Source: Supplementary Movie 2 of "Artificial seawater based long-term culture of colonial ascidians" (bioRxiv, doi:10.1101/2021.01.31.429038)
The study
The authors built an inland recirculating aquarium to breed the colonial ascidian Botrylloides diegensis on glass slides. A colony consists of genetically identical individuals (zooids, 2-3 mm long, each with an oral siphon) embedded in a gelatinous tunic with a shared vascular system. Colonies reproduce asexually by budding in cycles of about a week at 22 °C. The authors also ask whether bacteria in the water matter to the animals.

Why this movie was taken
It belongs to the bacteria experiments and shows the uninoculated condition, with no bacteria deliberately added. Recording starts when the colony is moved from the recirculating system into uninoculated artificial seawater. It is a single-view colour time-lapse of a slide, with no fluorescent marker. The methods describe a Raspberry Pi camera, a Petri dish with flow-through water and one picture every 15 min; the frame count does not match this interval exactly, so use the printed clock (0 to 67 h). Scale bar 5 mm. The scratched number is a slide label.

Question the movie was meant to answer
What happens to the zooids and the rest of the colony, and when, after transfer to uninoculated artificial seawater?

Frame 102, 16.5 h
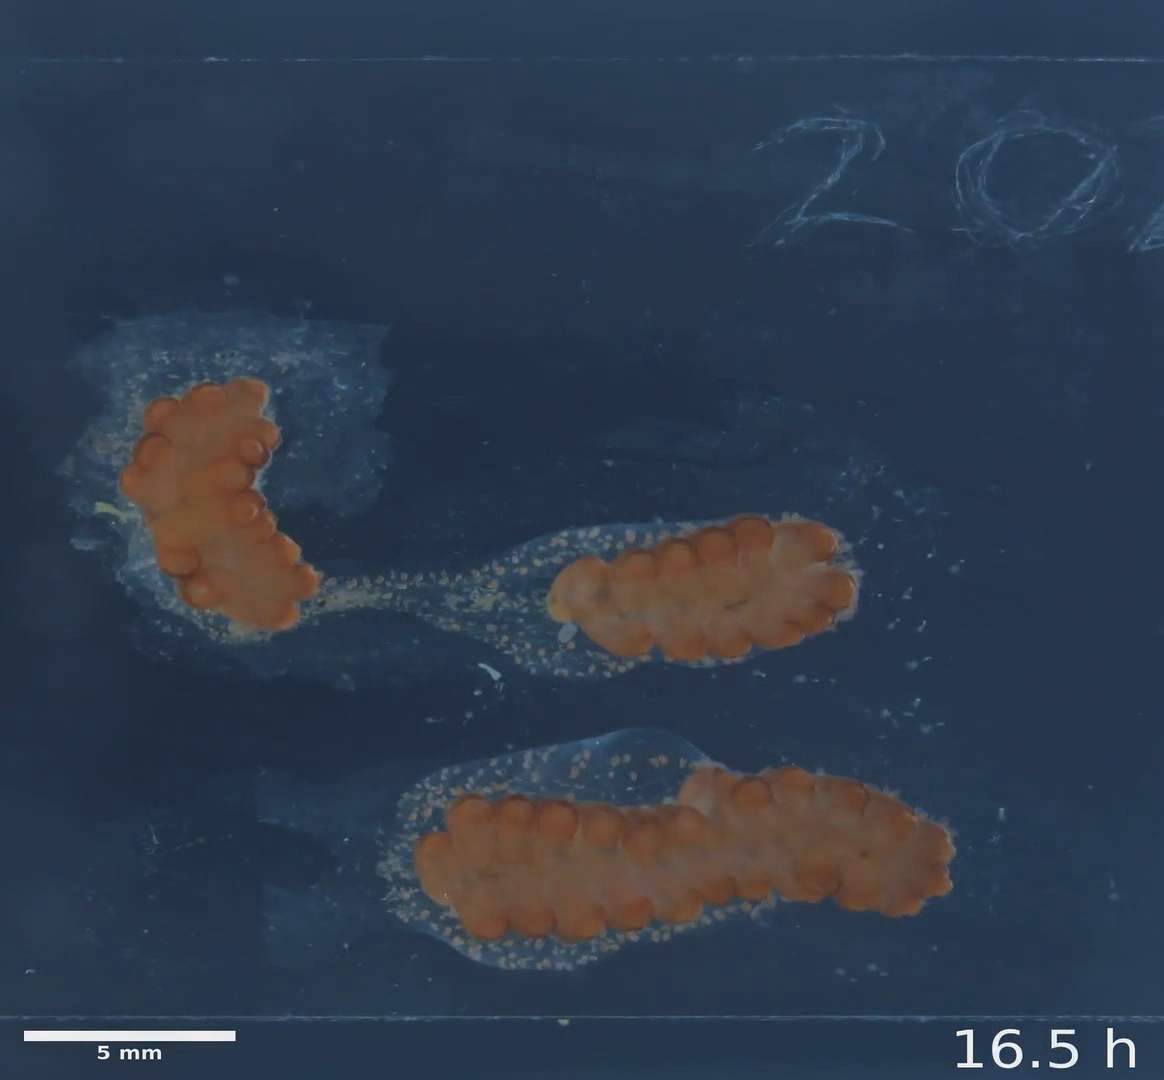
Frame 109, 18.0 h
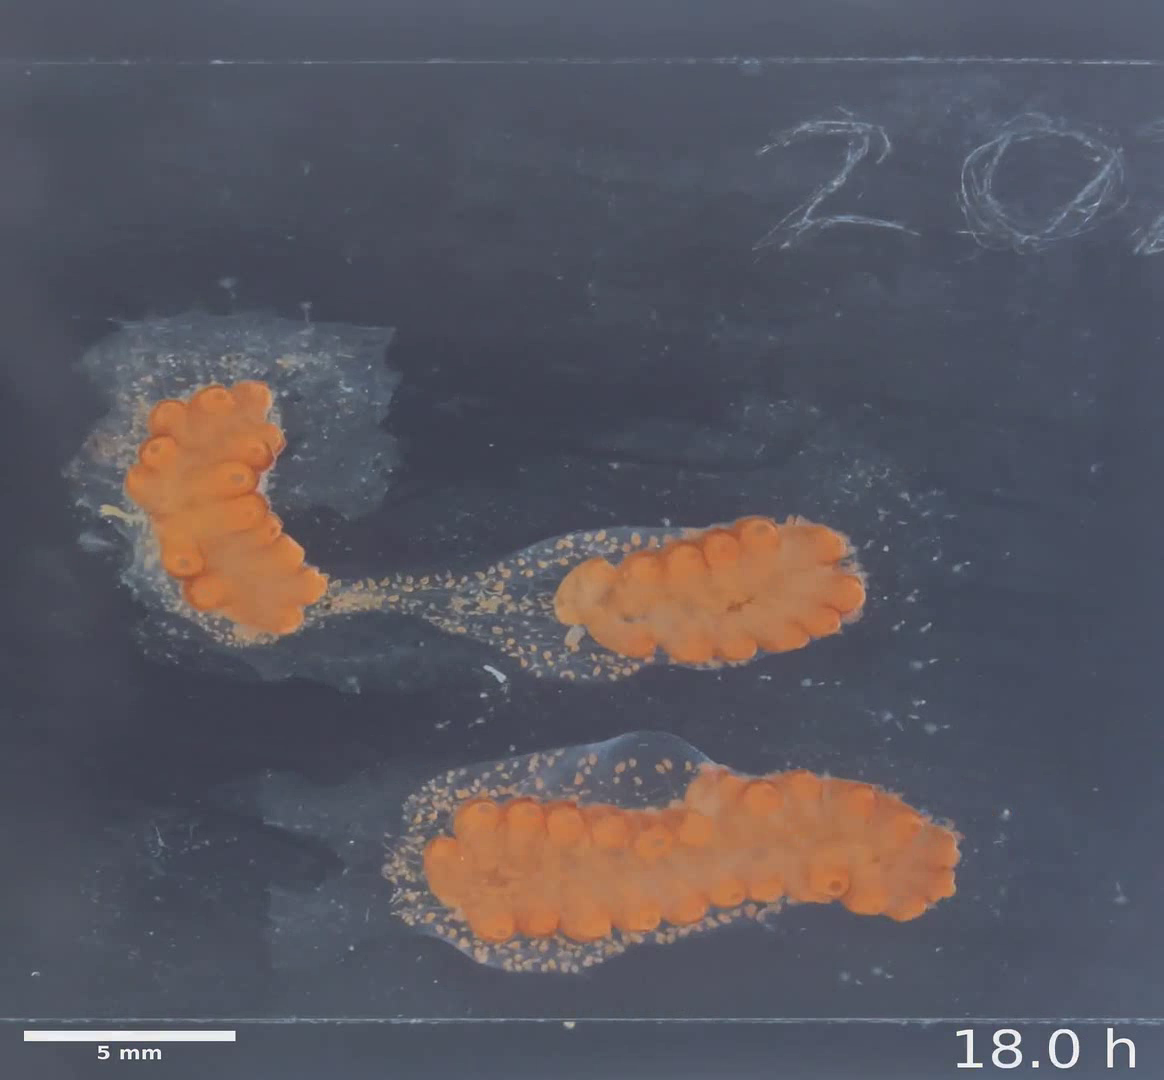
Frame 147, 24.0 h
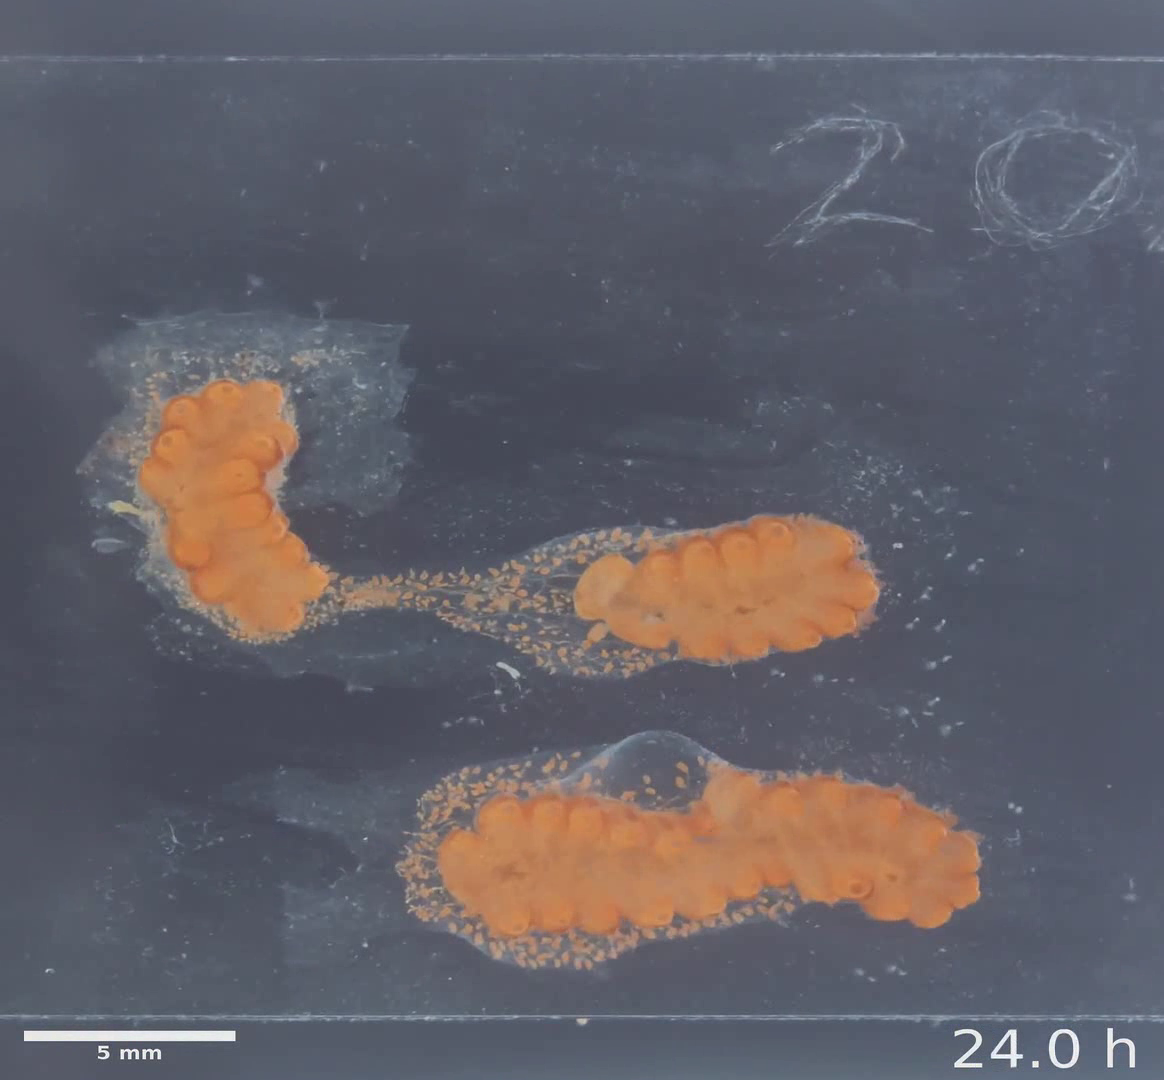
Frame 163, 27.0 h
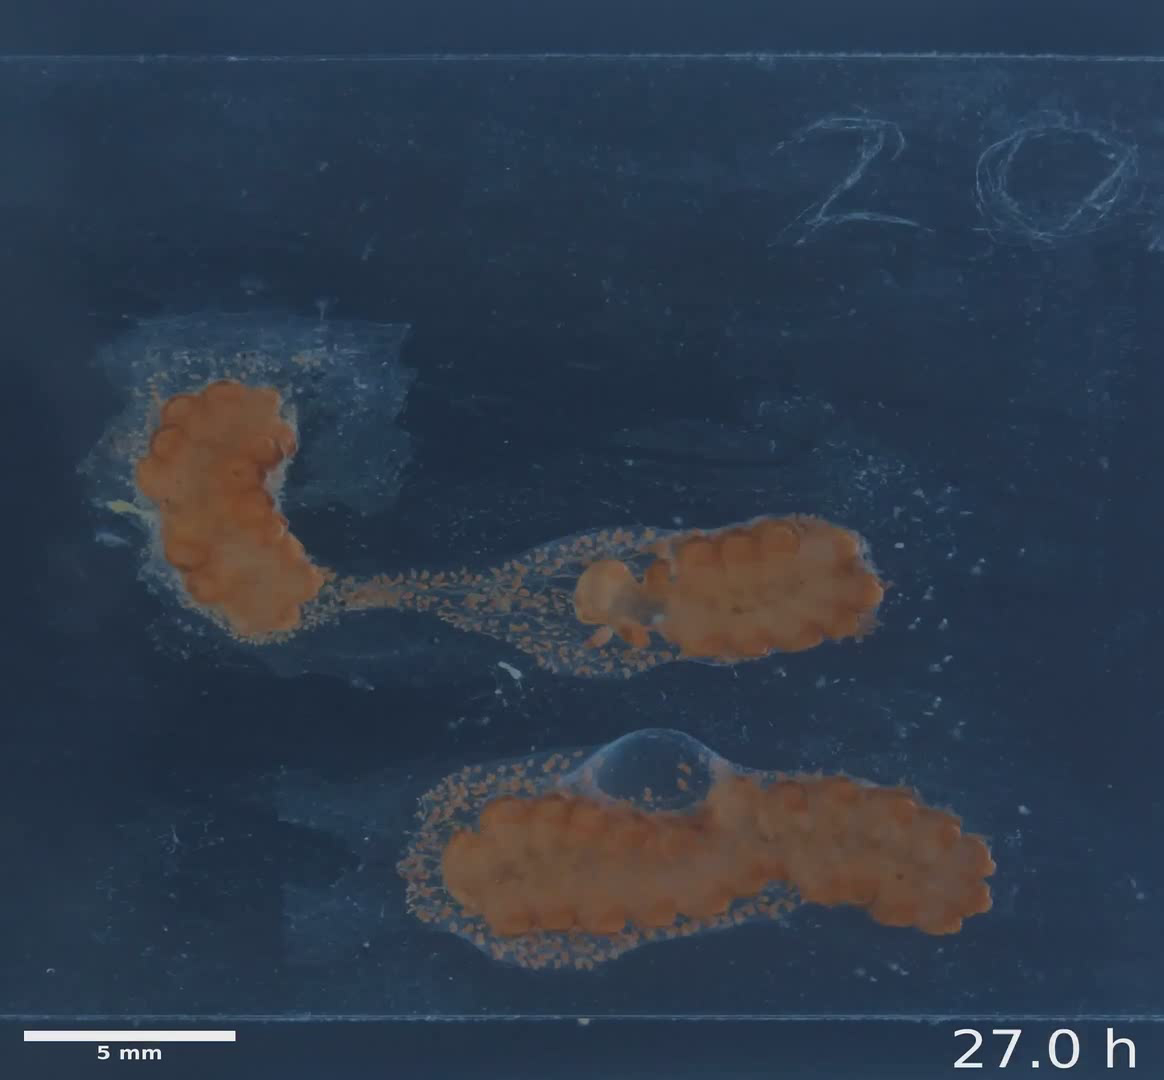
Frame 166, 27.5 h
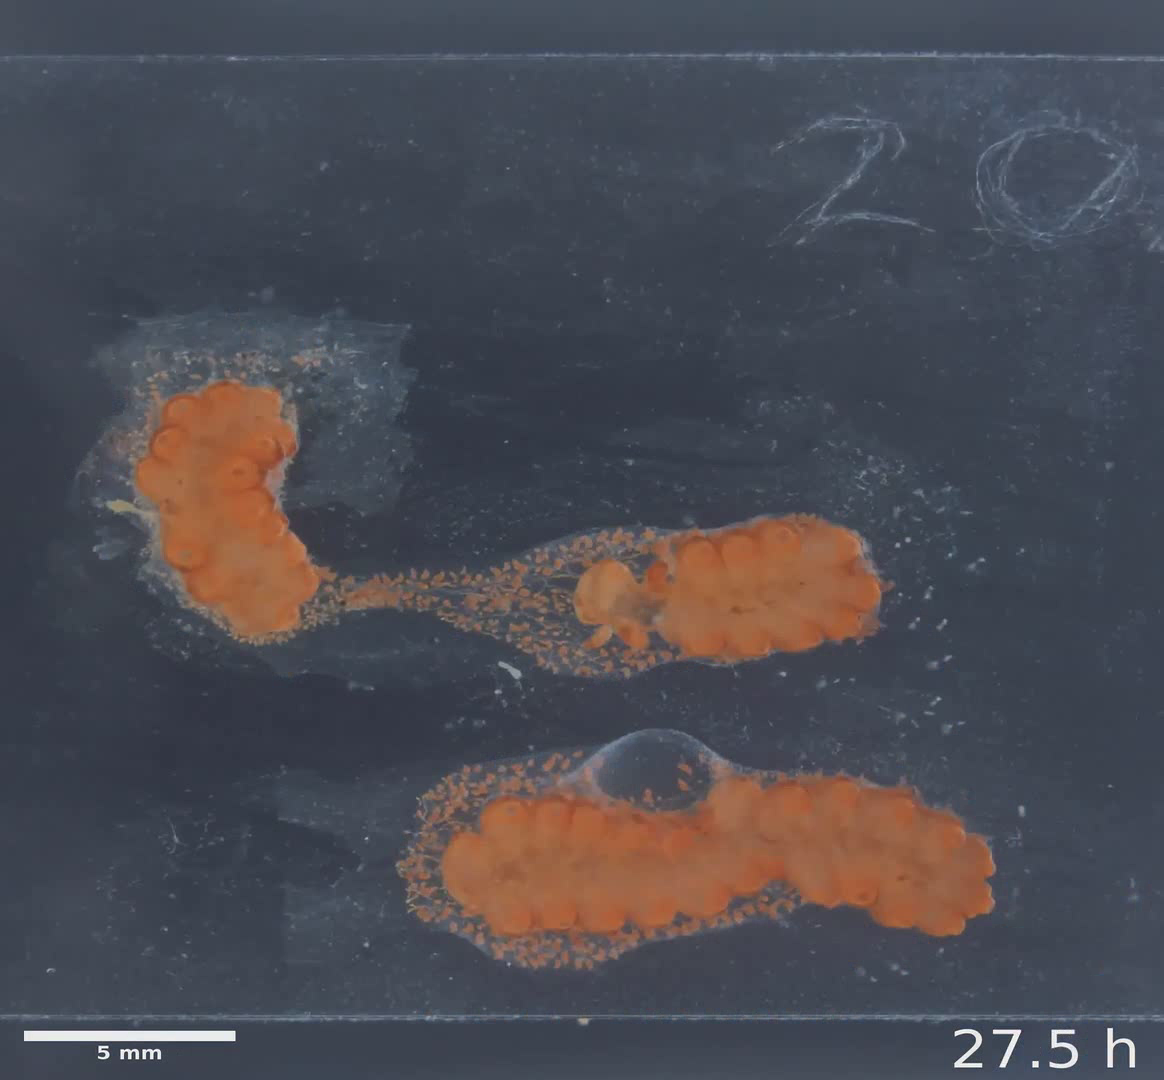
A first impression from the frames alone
A nearly colourless oval body takes on adult-like pigment within hours, in step with the ampullae. Seen: a small whitish oval sits outside the zooid row from 0 h, still whitish at 18 h, cream by about 21-23 h, and as strongly pigmented as the neighbouring tissue by 24-27 h. Lighting is bright throughout 18-24 h, and adjacent zooids do not change comparably. The bridge ampullae deepen in colour over the same hours. The notes do not describe this body. Inference: it is probably an exposed bud or a vessel bulb receiving pigmented blood cells, so it could time the delivery of pigmented cells before any adult has visibly collapsed. That would separate blood mobilisation (about 18-24 h) from regression. Its later fate is uncertain, because it joins a cluster of small bodies that partly become pale remnants.

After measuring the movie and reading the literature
Pale bud turns orange, like its blood vessels
One small colourless body beside a sea-squirt zooid gradually turns orange over about ten hours while 22 of 23 followed vessel tips nearby deepen too; it is most likely a young bud, and buds that start colourless and later gain pigment are already described in a related species.

What cannot be tested comes first: there is no view of blood flow, no labelled cells, no matched colony in system water and only one such body. Delivery of pigment by blood, and any effect of uninoculated water, are therefore inferences.

The observation itself is real in outline. A whitish oval about 0.40 x 0.27 mm lies against the pale zooid at the bridge end of the middle group from the first frame. Its normalised orange chroma rises from 0.02 at 0 h to 0.21-0.26 at 18 h, 0.49 at 24 h and about 0.58 at 26-27 h. Small shifts of the measuring disc do not change this, and 14-18 specks off the colony stay flat over 18-31 h.

Three measurements go against the first reader. The body was already coloured by 18 h; onset, under dim blue light, can only be bracketed at about 8-17 h. The colour does not persist: it falls to 0.44 by 31 h while vessel tips stay orange. And the adult area at this end had shrunk by about a quarter by 17 h, partly through contraction and movement, so the colour does not precede all adult change. It does precede the visible gap beside it, at about 24-26 h.

The vessel link is real but general. Of 23 bridge blobs followed from 17 to 27 h, 22 gained colour (34 others were lost by the tracker, and the light change at the start may inflate the rise). Bottom-group ampullae rise less and unevenly. Body and ampullae correlate at 0.86, 0.70 after detrending, with some shared exposure. Two slow rises in one colony do not show that one feeds the other, and no filling direction was resolved.

Followed by eye, the body joins a cluster of bud-like objects, enlarges at 42-51 h and ends as a small yellow remnant. The best reading is an exposed next-generation bud, later resorbed (about 75%); a vessel bulb or a failing bud remains possible.

The paper describes such a takeover, with part of the new generation resorbed, but not this body or its colour; its Fig. 1C shows orange ampullae in a normal cycle. In Botryllus, secondary buds lacking pigment that join vessels and later colour are described, as is pigment in resorbing buds (PMC8675491). Pigment-loaded vessels are known in torpid Botrylloides. Movie 1 shows no ampulla colour jump at takeover, at daily sampling. What is left is one hours-scale colour curve: an ordinary event, not a new finding.

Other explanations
1) Enlarged ampulla or vessel bulb filling with pigmented blood (about 15%): for, shared rise and pale ampullae at the right edge at 2.5 h; against, large size, later bud-like growth, colour loss while ampullae stay orange. 2) A failed or regressing bud gathering pigmented phagocytes (about 10% as the main account of the 18-27 h rise): for, PMC8675491 describes pigment in loser buds in late resorption and this body ends as a remnant; against, it is not shrinking when it colours, as far as size could be measured (24-26 h). 3) Orange ampulla or tissue sliding over or behind a pale object: an ampulla does abut and contaminate the distal third, but proximal (0.15 at 18 h to 0.52 at 26 h) and middle (0.24 to 0.61) parts rise too, so it is not the whole cause; tissue behind a translucent body cannot be excluded in one view (about 10%, overlapping the identity rivals). 4) Exposure or white balance: rejected as the cause by 14-18 flat specks and the label, but it distorts the onset. 5) Pigment made inside the bud rather than delivered: not distinguishable.

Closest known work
Nearest: PMC8675491 (passages read). In Botryllus schlosseri, overlooked secondary buds are small (250 x 100 um), lack pigmentation, join the vasculature and later show pigmentation over days; loser buds gather pigmented cells in late resorption. Same: small colourless body by vessels, later pigment, eventual resorption of some buds. Differs: species, surgery rather than transfer, days rather than about ten hours. Left as new: only an hours-scale colour curve for one body in B. diegensis. PMC10264598 (passages read): torpid Botrylloides leachii with dilated vasculature loaded with pigment cells; same vessel darkening, no bud time course. PMC9720745 (passages read): takeover with clearance of adult cells by circulating phagocytes; no colour timing. PMC8449185 (passages read): survival data of this study. PMC7477574 and PMC12212465: search results only, not opened.

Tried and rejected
Illumination as the cause (specks, label, debris). ROI placement as the cause (jitter). Pure overlap by an ampulla (axial profile; hand-placed axis, and the proximal value at 1.6 h was contaminated by the zooid). A directional filling front: unresolved, the middle leads the proximal part by only about 0.05-0.15 and the distal part includes the ampulla. Automatic size tracking between 1.6 and 23 h failed. 'Before any adult change' came out against the claim. Movie 1 showed no ampulla colour jump. The automatic bottom-lower ampulla region found no usable ampullae.

